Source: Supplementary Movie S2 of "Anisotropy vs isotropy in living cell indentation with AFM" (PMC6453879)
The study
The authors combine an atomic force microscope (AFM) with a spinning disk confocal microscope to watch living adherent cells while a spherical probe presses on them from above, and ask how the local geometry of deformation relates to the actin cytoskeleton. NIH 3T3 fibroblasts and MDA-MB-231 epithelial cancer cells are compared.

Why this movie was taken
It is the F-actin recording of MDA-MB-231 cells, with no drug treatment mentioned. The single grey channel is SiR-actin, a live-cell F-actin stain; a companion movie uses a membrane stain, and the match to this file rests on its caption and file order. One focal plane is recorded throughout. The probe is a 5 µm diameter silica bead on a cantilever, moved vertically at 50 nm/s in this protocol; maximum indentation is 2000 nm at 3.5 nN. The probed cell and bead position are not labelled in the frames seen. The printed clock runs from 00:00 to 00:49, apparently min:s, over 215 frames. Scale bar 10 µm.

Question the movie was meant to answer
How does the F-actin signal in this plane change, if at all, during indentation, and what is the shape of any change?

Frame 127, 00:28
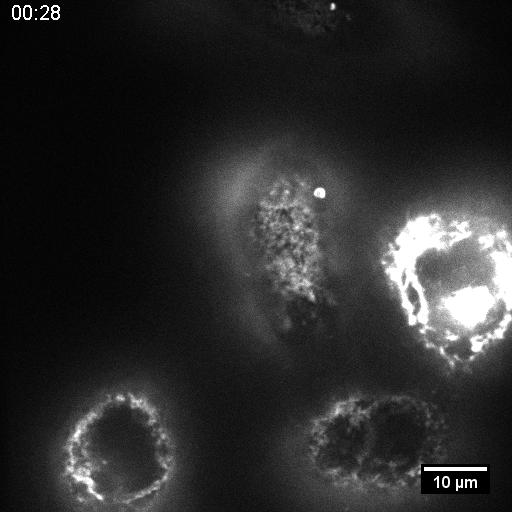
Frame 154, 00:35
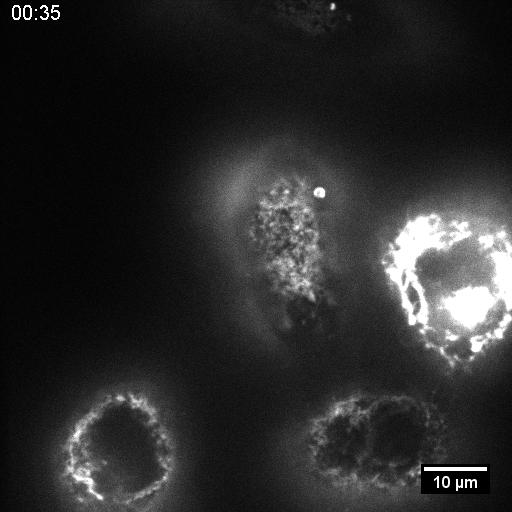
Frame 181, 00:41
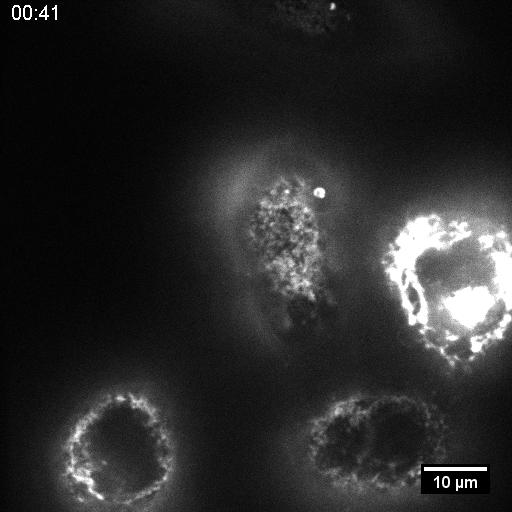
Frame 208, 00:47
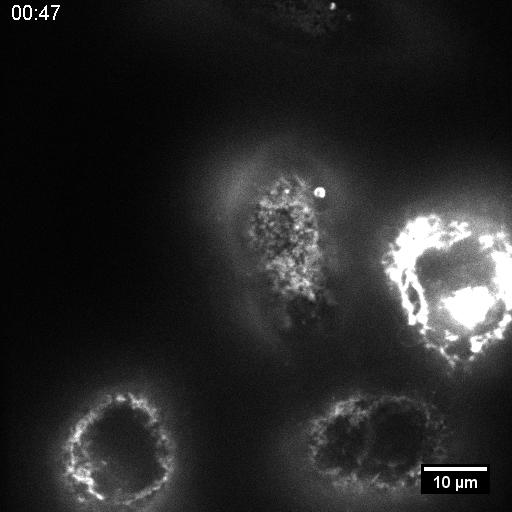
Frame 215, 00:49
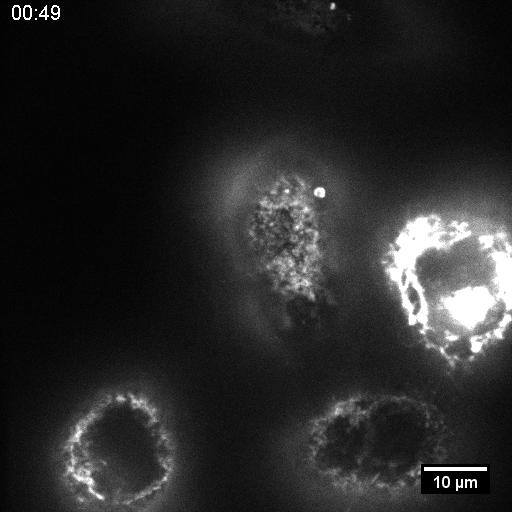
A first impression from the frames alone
Slow second-phase pattern after the pit refills: dimmer, coarser centre inside a brighter, wider surround. Seen: after the fast pit closes by about frame 130, the contact site dims again slowly while the mesh around it brightens and reaches farther outward. It ends different from the starting state. Inference: this may be a residual shallow dent with a raised flank, delayed cortical flow or filament gathering around a loaded site, or the cell slowly rising in a fixed plane. Centre and surround change in opposite directions, which bleaching alone cannot produce. Slow drift remains a serious alternative, because the lower cells' cut rims also creep outward.

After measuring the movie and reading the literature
After-press actin ring: probably a focus effect
After a bead is lifted off one cancer cell, the actin picture slowly turns into a dim centre inside a brighter ring; in a single focal plane this most likely reflects a small upward shift of the cell top relative to the plane plus loss of light reflected by the probe, but whether the focus or the cell moved could not be tested.

What could not be tested comes first: no z-stack after release, sham approach or focus lock exists here, and the unpressed rims in S2 do not give a consistent focus shift. The cause below is inferred from one pressed cell.

What is seen is solid. The pit in the dorsal actin mesh closes by frame 130. Over the next 70 frames the bleach-corrected centre falls from 122 to 104, the ring 4-7 um out rises from 123 to 138 and sharpens, and the mesh patch grows from about 207 to 220 um2. Bleaching cannot give opposite signs, and lateral drift is small.

Two things qualify the first reading. The ring was already gaining before contact at about half the later rate, and centre mesh contrast was already falling. And a cell-free patch beside the cell brightens as the probe descends, fades as it rises and steps down when it leaves, in both S2 and S3. Reflected light therefore contributes, by my estimate a quarter of the centre loss.

The rest fits a dome moving up through a fixed plane: apex out of focus, flanks in. A simple model needs 0.1-0.2 um of rise, and Figs S3 and S10 show this geometry. The centre keeps more contrast than at equal brightness during pressing, and mesh features do not travel radially, which speaks against a re-formed dent or actin flow.

Several results go the other way. The dim spot sits within about 1 um of the contact site and stays there; my earlier finding that it moved away did not survive re-measurement. The change is fastest just after unloading and decelerates, with time constants of 7-11 s, as a viscoelastic tail or sticking bead would. The S2 rims moved +29, -43 and +11 nm. So the pressed cell itself may have risen.

Movie S3, same field with membrane dye, repeats it only in part: centre dims and outline spreads, without a bright ring. There 2 of 3 unpressed rims also spread, so drift is plausible on this rig. S1 stops before any second phase.

The paper shows this cell only before and during pressing (Fig 3) and reports reversible indentation elsewhere (Fig S9). Verdict: a real image change in one cell, more likely sectioning geometry than actin; dent, actin gathering and cell-specific rise remain possible.

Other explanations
A. Pressed cell rises (slow rebound, or bead still sticking and pulling up), 25%, counted inside the 65%. For: starts at frame 130, when the bead returns to contact height; decelerates; sits over the contact; S2 neighbours inconsistent. Supplement says membrane patches attached to probes in some cases; example retract curve in Fig S11C, another cell, lies below approach. Against: ring trend precedes contact; no snap-back in the 12 frames after probe removal.
B. Residual or re-deepening shallow dent with raised flank, 13%. For: position over the contact; Fig 5f shows slight flank elevation during indentation of an MDA-MB-231 cell. Against: contrast path differs, though the bead's own light differs between the two phases; centre mean had regained its pre-contact value by 130; Fig S9 shows recovery in one other cell.
C. Actin flow or gathering, 10%. For: ring contrast +25%, and S3 membrane shows no matching ring gain, so an actin-specific part is not excluded. Against: mesh features do not move radially.
D. Reflected light alone, 7%. For: a check. Against: it cannot sharpen the ring, and the centre mean stayed flat during approach.
E. Other, including bleaching, 5%.

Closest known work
Nearest: PMC6453879 (source; opened in passages, figures, supplement): same cell, indentation reported reversible; no post-release time course. What is left as new is only the description of this slow post-release image change in one cell.
PMC3446885 (passages opened): bead indentation of 3T3 cells, hysteresis, beads that stuck and stretched cells. Same: viscous lag and adhesion. Differs: no fixed-plane actin imaging after release in the passages read.
PMC8649806 (passages opened): HeLa height changes read by defocus in a fixed plane over about 20-50 s. Same: height read as defocus. Differs: osmotic shock.
PMC7412258 (not opened; abstract in search): actin around internalised nanofibres; not comparable. Eight searches in all gave nothing closer.

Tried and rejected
Withdrawn after re-checking: that the dim spot is clearly off the contact site and moves away from it. The first pit centroid (236, 287) was texture-dependent; fractional maps at two smoothings show the pit centre itself wandering in x from 274 to 285 and the dim spot fixed.
S3 dim centroid (236, 294) lies about 2 um from its bead-glow centroid (234, 282) and differs from S2; not explained.
Rim tracking as focus gauge: responds in S3, inconsistent in S2. Top unpressed en-face patch: area 92.6 to 97.2 um2, cut by the frame edge, not decisive. Central-outline correlation in S2 contradicts the area result. Automatic S2 apex finding landed on the lower edge. Map correlations of the second phase: pit 0.35, pre-contact 0.59, probe-removal step 0.71, suggestive only. S1 measured: no second phase recorded.

